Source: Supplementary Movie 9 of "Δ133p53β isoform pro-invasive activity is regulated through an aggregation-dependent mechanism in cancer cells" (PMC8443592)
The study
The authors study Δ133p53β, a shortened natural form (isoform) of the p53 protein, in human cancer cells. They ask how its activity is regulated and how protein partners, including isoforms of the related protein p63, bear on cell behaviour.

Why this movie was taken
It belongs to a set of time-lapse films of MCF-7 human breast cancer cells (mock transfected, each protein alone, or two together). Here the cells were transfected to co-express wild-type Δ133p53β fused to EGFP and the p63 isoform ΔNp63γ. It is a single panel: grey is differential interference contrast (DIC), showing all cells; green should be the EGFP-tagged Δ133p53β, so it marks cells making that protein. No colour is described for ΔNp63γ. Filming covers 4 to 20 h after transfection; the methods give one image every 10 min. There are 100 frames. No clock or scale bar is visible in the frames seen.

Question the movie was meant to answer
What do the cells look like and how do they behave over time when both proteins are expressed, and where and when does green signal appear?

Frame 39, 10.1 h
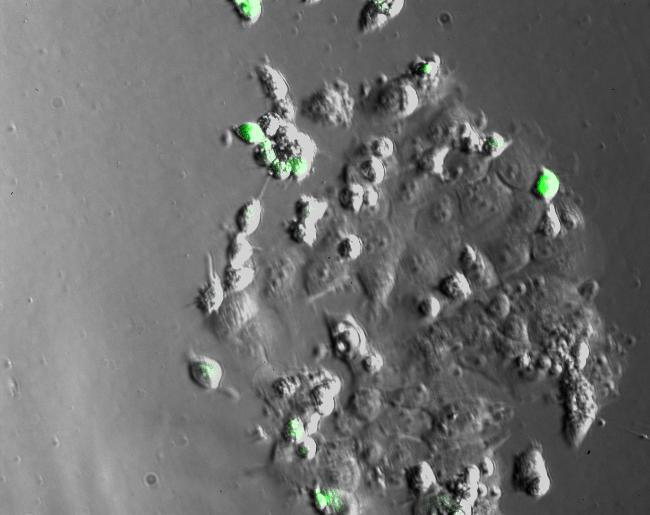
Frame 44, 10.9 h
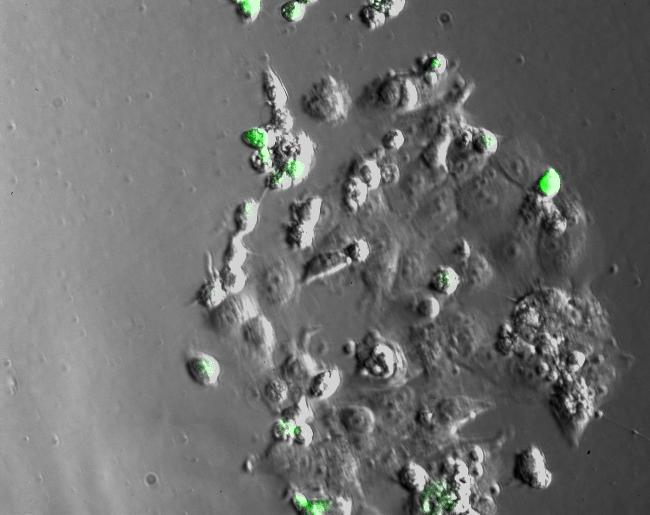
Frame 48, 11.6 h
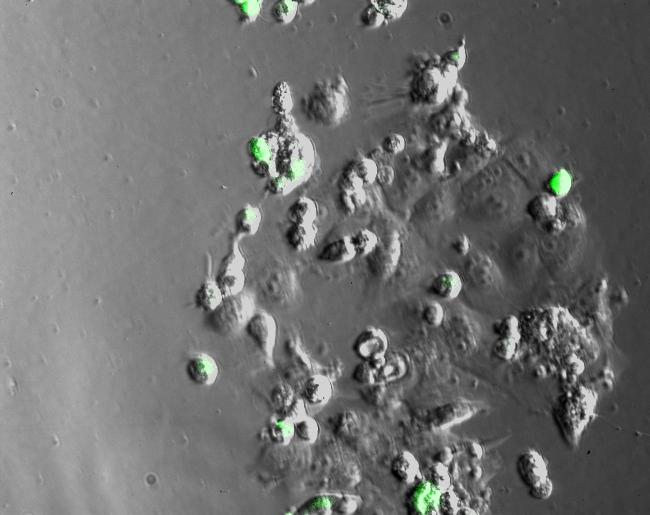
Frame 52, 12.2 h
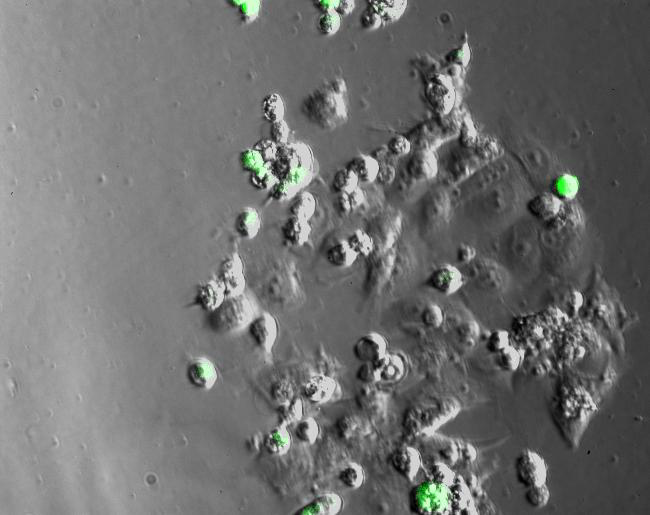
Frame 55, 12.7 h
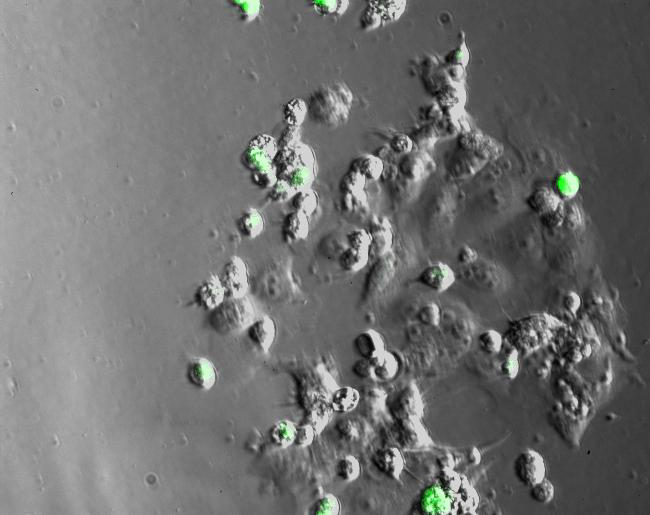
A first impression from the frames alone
Possible cell-in-cell (entosis-like) sequence as the sheet loses substrate grip. Seen: a cell shows a bull's-eye round inclusion at about 9.8-10.8 h. It becomes several ring-like bodies at 10.9-11.6 h. From about 12.6 to 15.3 h a thin crescent hugs a neighbouring round cell for more than two hours. Established: entosis, where one living cell enters another after matrix detachment, is well described in MCF-7, and a crescent-shaped host wrapped around a round inner cell is its typical look. Inference: the earlier reading (vacuole or fragmentation) may miss repeated or incomplete internalisation, which weak substrate adhesion with retained cell contact would favour. A vacuole, or a cell lying on top of another, remains possible. The background does not mention this fate.

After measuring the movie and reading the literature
Ring-shaped cell bodies, not proven cell-in-cell
In one film of breast cancer cells, a single cell briefly looks as if it holds another round cell, but no cell is seen going in, it soon breaks into round pieces, and a later crescent beside one piece turns out to be a separate neighbour.

What would decide this, optical sections, membrane and death markers, and counts over many fields, does not exist in the film. The claim rests on one bull's-eye and one crescent.

The bull's-eye is real. It is first clear at frame 36 in a retracting cell low in the colony and lasts about an hour in both focal planes, so it is not a focus trick. The inclusion is as wide as an isolated rounded cell, which favours cell-in-cell, but also about as wide as a flat-cell nucleus. The cell has no green signal in the bull's-eye, and the later bodies only a faint tint, while a nearby positive cell is clear; whether it was transfected is unknown.

The proposed sequence is not supported. Just before the ring the cell is a dome, then a bar; nothing is seen going in, and the small neighbour stays outside. It then blebs and separates into two large and several small bodies; the large ones stay round for about seven hours and drift apart. My preferred reading, a detaching cell contracting and breaking up, is an inference. Part of the change from bull's-eye to several rings spans stage/focus jumps, and thin arcs at frames 46-54 resemble those on an isolated round cell.

The crescent is wider than such fringes from about frame 58 to 73. It covers one flank, is continuous with a passing cell at frames 59-61, and at frames 70-76 fills out into a separate cell. It is contact, not observed enclosure.

Cell-in-cell remains possible for the bull's-eye. A curved boundary at frames 12-22 may mean two cells already overlapped. Two of five other films hold a clearer ring figure, one each: ΔNp63α alone and Δ133p53β with ΔNp63α. The look is therefore not special to this protein pair. In the ΔNp63γ film a similar ring was a cell about to divide. Sampled mock frames showed no clear case, but this was by eye, one field per condition, and the automatic detector failed.

The source passages read use these films only for an EMT-like phenotype; lower E-cadherin on double expression does not favour classical entosis. Entosis in adherent MCF-7 is published with proper markers, and mutant p53 is linked to engulfment (abstract). Nothing new is established here: it is one ambiguous example of a known kind.

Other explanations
1) True cell-in-cell (entosis-like), later released or broken up, about 25%. For: cell-sized inclusion with gap; early two-body boundary; clearer ring figures in 1 case each in Movies 6 and 8; published in adherent MCF-7. Against: 0 entries seen, enclosure not resolvable in one DIC plane, ring lasts only about 1 h, no intact host afterwards.
2) Mitotic rounding, perhaps failed, about 10%. For: in Movie 7 a ring at frame 42 becomes two daughters by frame 46, and here too two large bodies emerge. Against: extra small bodies; the large ones never respread.
3) One cell lying over or under another, about 13%. For: possible overlap at frames 12-22. Against: nothing decisive; the ring is visible in both focal planes, but two planes cannot exclude it.
4) Focus artefact, about 2% for the bull's-eye (it is present in the sharp frames 36-38 and 41), though focus does explain part of the thin arcs at frames 46-54.

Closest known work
Nearest, opened (passages): PMC5505699: adherent MCF-7 cells undergo mitosis-linked entosis under basal conditions, seen by time-lapse. Same: cell line, adherent culture, round-body-in-cell look. Differs: entry, markers and counts shown there; no p53/p63 isoform expression. What would be left as new is only an effect of these isoforms, which was not tested here.
Opened (passages): PMC12524069: dyed MCF-7 entosis under matrix-deprived conditions. Same line; differs in a suspension-type assay and MEK inhibitors.
Not opened, abstract only: PMC6076230, mutant p53 promotes live-cell engulfment; PMC12218370, mutant p53 and SH3BGRL; both differ in using mutant p53, not Δ133p53β. PMC5315499, Δ133p53β and apoptosis via RhoB; no cell-in-cell in the opening shown.
My searches returned no paper on Δ133p53β or ΔNp63 with entosis.

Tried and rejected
An automatic circle (Hough) search in all six MCF-7 movies failed its positive control (it did not recover the known bull's-eye), so its counts were discarded. Unblinded viewing of sampled full frames replaced it; no frequency is claimed. Mock candidates at frames 13-15 and 43-49 were zoomed: transient rounding and clustered cells, no clear enclosure. Size was tried as a discriminator and does not separate cell from nucleus.

